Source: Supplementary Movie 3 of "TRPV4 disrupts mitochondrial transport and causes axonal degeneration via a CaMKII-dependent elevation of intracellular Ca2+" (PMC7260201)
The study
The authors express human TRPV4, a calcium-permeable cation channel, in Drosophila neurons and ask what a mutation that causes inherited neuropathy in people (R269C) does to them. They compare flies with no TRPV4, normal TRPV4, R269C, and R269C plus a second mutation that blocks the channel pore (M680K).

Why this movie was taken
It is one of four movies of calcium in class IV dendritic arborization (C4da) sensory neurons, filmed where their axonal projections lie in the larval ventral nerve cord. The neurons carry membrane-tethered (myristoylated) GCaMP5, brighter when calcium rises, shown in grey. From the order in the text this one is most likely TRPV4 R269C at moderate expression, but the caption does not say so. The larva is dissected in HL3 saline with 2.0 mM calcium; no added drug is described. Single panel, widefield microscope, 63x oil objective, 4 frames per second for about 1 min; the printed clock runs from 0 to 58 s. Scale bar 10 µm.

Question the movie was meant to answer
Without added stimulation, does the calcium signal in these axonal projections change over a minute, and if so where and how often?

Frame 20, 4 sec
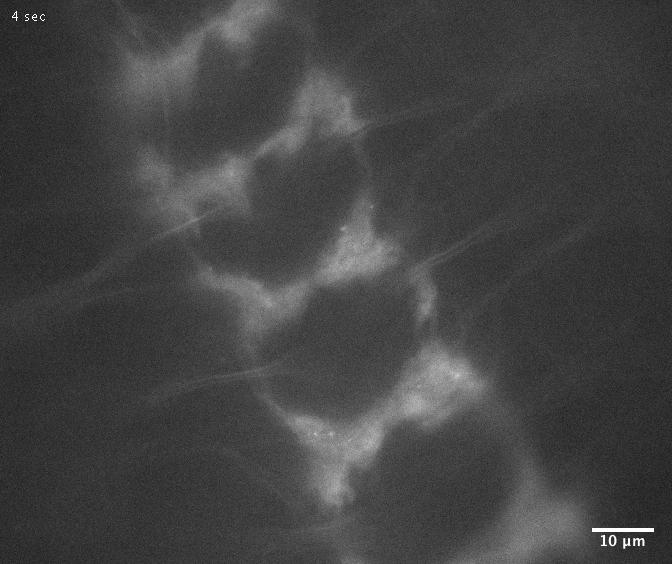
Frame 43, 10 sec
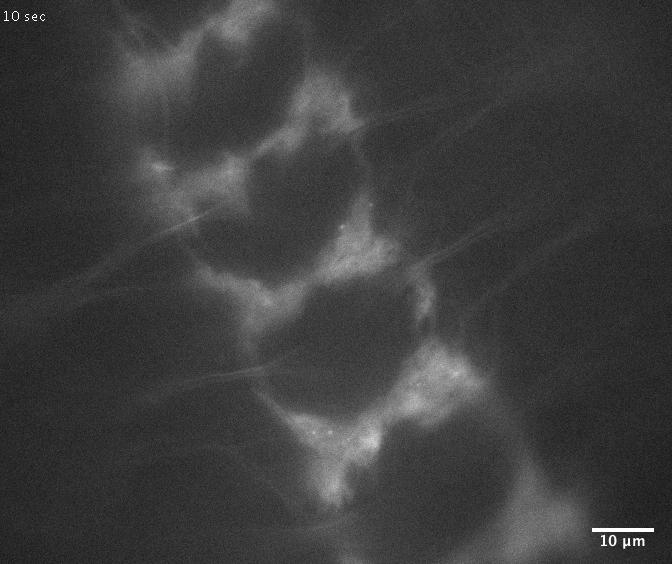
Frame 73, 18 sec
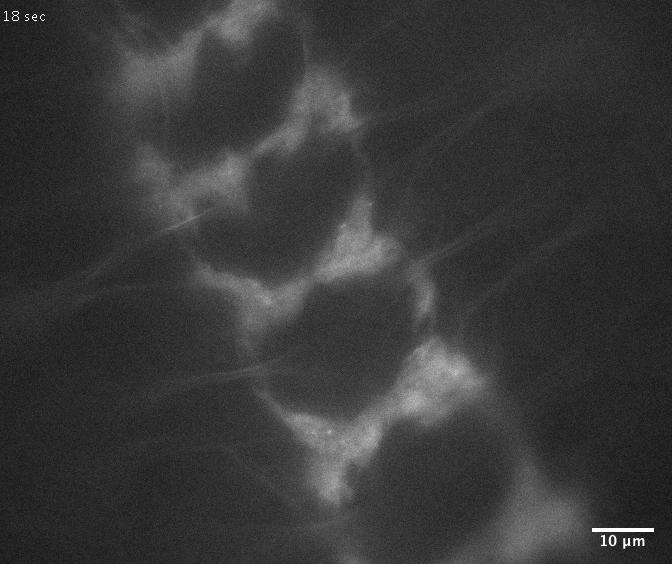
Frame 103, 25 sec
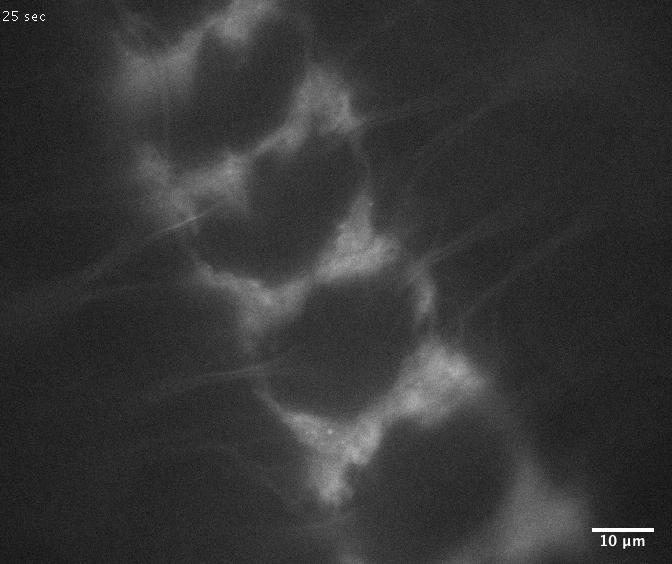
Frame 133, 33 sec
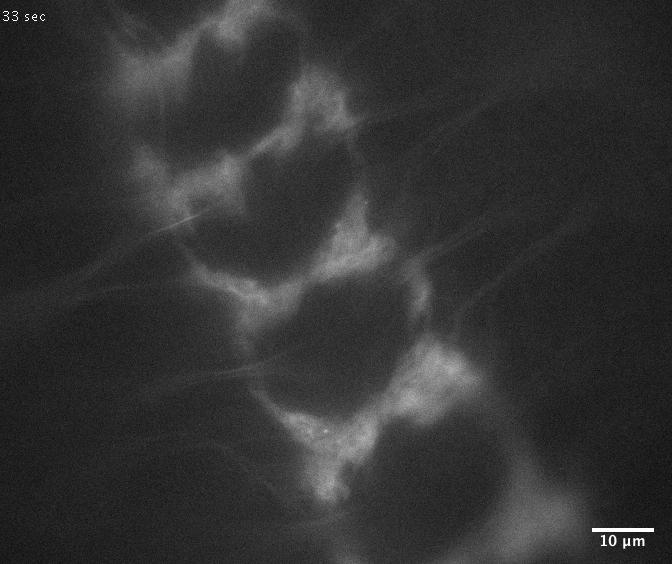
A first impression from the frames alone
Unstimulated C4da terminals raise calcium one short branch at a time, without a resolved wave from the incoming axon. Seen: from about 4.5 s, stretches a few micrometres long brighten in place for about one to several seconds while neighbouring axons stay steady. Clear examples are frames 34-54, 61 and 236. No rise is resolved travelling along an incoming bundle. Known: a spike invading a terminal arbor should load many branches of that axon. Inference: the calcium probably enters (or is released) locally in the terminal, as sparse channel opening or store release would do. Orthodromic firing of a whole neuron fits less well. A constitutively active TRPV4 is often pictured as a steady leak; this looks more like discrete quanta. The genotype is inferred, not stated.

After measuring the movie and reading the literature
Tiny local calcium flashes in resting sensory axons
In one film of resting fly pain-sensing neurons, probably carrying a neuropathy form of the TRPV4 channel, 32 calcium flashes were counted, each typically about 2 µm long and 1.5 s; the paper already counted such flashes, and whether each starts locally or follows a spike of the whole neuron is untested.

The tests that would decide the claim come first: blocking spikes, removing external calcium, emptying stores, and recording cell body and terminal together. None can be run on these files. The local origin proposed by the first reader is therefore untested.

What is seen is clear. C4da axons form a ladder in the larval nerve cord, and in this film, probably TRPV4 R269C, short pieces of the ladder flash without added stimulus. After removing 41 frames around tissue movement, 32 brightenings remain and no dips. The typical flash is 1.9 µm long, lasts 1.5 s and raises local light by 22%. One site stays bright for 6 s and later flashes briefly.

In the presumed no-TRPV4 and pore-dead films the same detector found none, and a simplified version recovered 24 of 24 planted events of 22-30% in each. Fainter events would be missed, and a looser detector did give 7 and 10 weak rises there. Presumed normal TRPV4 has one clear event. That is one larva per genotype; the genotype effect rests on the paper's six animals per group.

Several measurements go against the description. Flashes are not strictly one at a time: two sites 35 µm apart start together at frame 60, and four separated sites start at frames 231-232. Distant co-onset is 14 pairs against 7.6 expected (p = 0.027), but 8 against 5.7 without the last two seconds (p = 0.20). For the frame-60 flash the incoming bundle rose about 2 standard deviations above its null; for the last flash it did not. One of four profiled flashes did not stay in place but lengthened from 1.8 to 3.9 µm. This could be a slow local spread, but also a saturating indicator or a neighbouring bouton lighting later.

Absence of a travelling wave says nothing, because a spike crosses the field within one frame. What favours a local source is the small footprint; what favours whole-cell firing is the co-onset, the dense labelling with thin focus, and the authors' own link to spontaneous activity and raised firing in CCAP neurons. I put local origin at 55% and firing at 35%. 'Discrete quanta' goes beyond the data.

The paper already reports the flashes, their rate, and dependence on R269C and an open pore (Supplementary Fig. 7b). Size, duration and spread are not described in the passages read. Local TRP-channel hotspots are known in mammalian sensory neurons and TRPV4 sparklets in endothelium. What is left as new is a description from one film, a new case of a known kind.

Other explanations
1. Whole-neuron firing or bursts, seen as isolated in-focus boutons (about 35%). For: R269C raises firing 5.8-fold in CCAP neurons; the authors stress spontaneous neural activity; co-onsets and the 2 SD bundle rise. Against: median 1.9 µm footprint; no bundle rise at frames 232-236; synchrony not above chance without the last 2 s.
2. Store release (RyR/IP3R), a form of local origin inside the 55%. For: one elongating event that stalls; the authors raise ER release, with partial suppression by RyR RNAi in the wing screen. Against: no store test in these axons, one event only.
3. Movement or focus (under 5% as explanation of the 32). It explains many raw detections (57 reduced to 32, all 8 dips removed), and one retained event overlaps motion.
4. 475 nm excitation driving C4da neurons (about 5% as sole cause). Excitation was 475 nm; C4da neurons are described as blue-light responsive (abstracts). Against: same illumination, 0 events in Movies 1 and 4. It may still act as trigger.
5. Injured terminals: untested.

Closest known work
Nearest: PMC7260201 (opened, source): the same flashes, counted by genotype. Left as new: footprint, duration, co-onset statistics and one elongating event, all from one film.
PMC13505323 (passages opened): TRPC3-driven spontaneous near-membrane calcium hotspots in mammalian DRG neurons, dependent on extracellular calcium. Same kind; different channel, compartment and animal.
PMC3765507 (opened; meeting abstract): TRPV4 sparklets in endothelium, attributed to single channels. Same channel, different cell, with pharmacology. Primary paper PMC3715993 not available.
PMC8390926 (passages opened): C4da axon calcium after laser injury; evoked, not spontaneous.
Abstract only: PMC6692577 (TRPV4 influx with IP3R release, endothelium), PMC4337616 (TRPV1 sparklets in DRG neurons), PMC7721441 (TrpML microdomain transients in fly astrocytes).

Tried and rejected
Detector's own motion flag: never fired; replaced by frame-shift jumps. First four-movie run and first planted-event run returned nothing; rerun with lighter code. The planted-event test used a simplified detector (no gradient correction, coarser baseline), so recall is approximate. Raw counts of 131 in main and 84 in Movie 2 rejected as motion-laden; that run also gave 7 and 10 weak rises in Movies 1 and 4, which the stricter run did not keep. Scale-bar and clock hits discarded. The difference map for frames 38-54 shows a general rise, since global scaling mixes bleaching with signal. Only 4 events were profiled for spread and one bundle for axonal rise; the traced ridge may leave the bundle left of x = 140. No rhythm test was made.

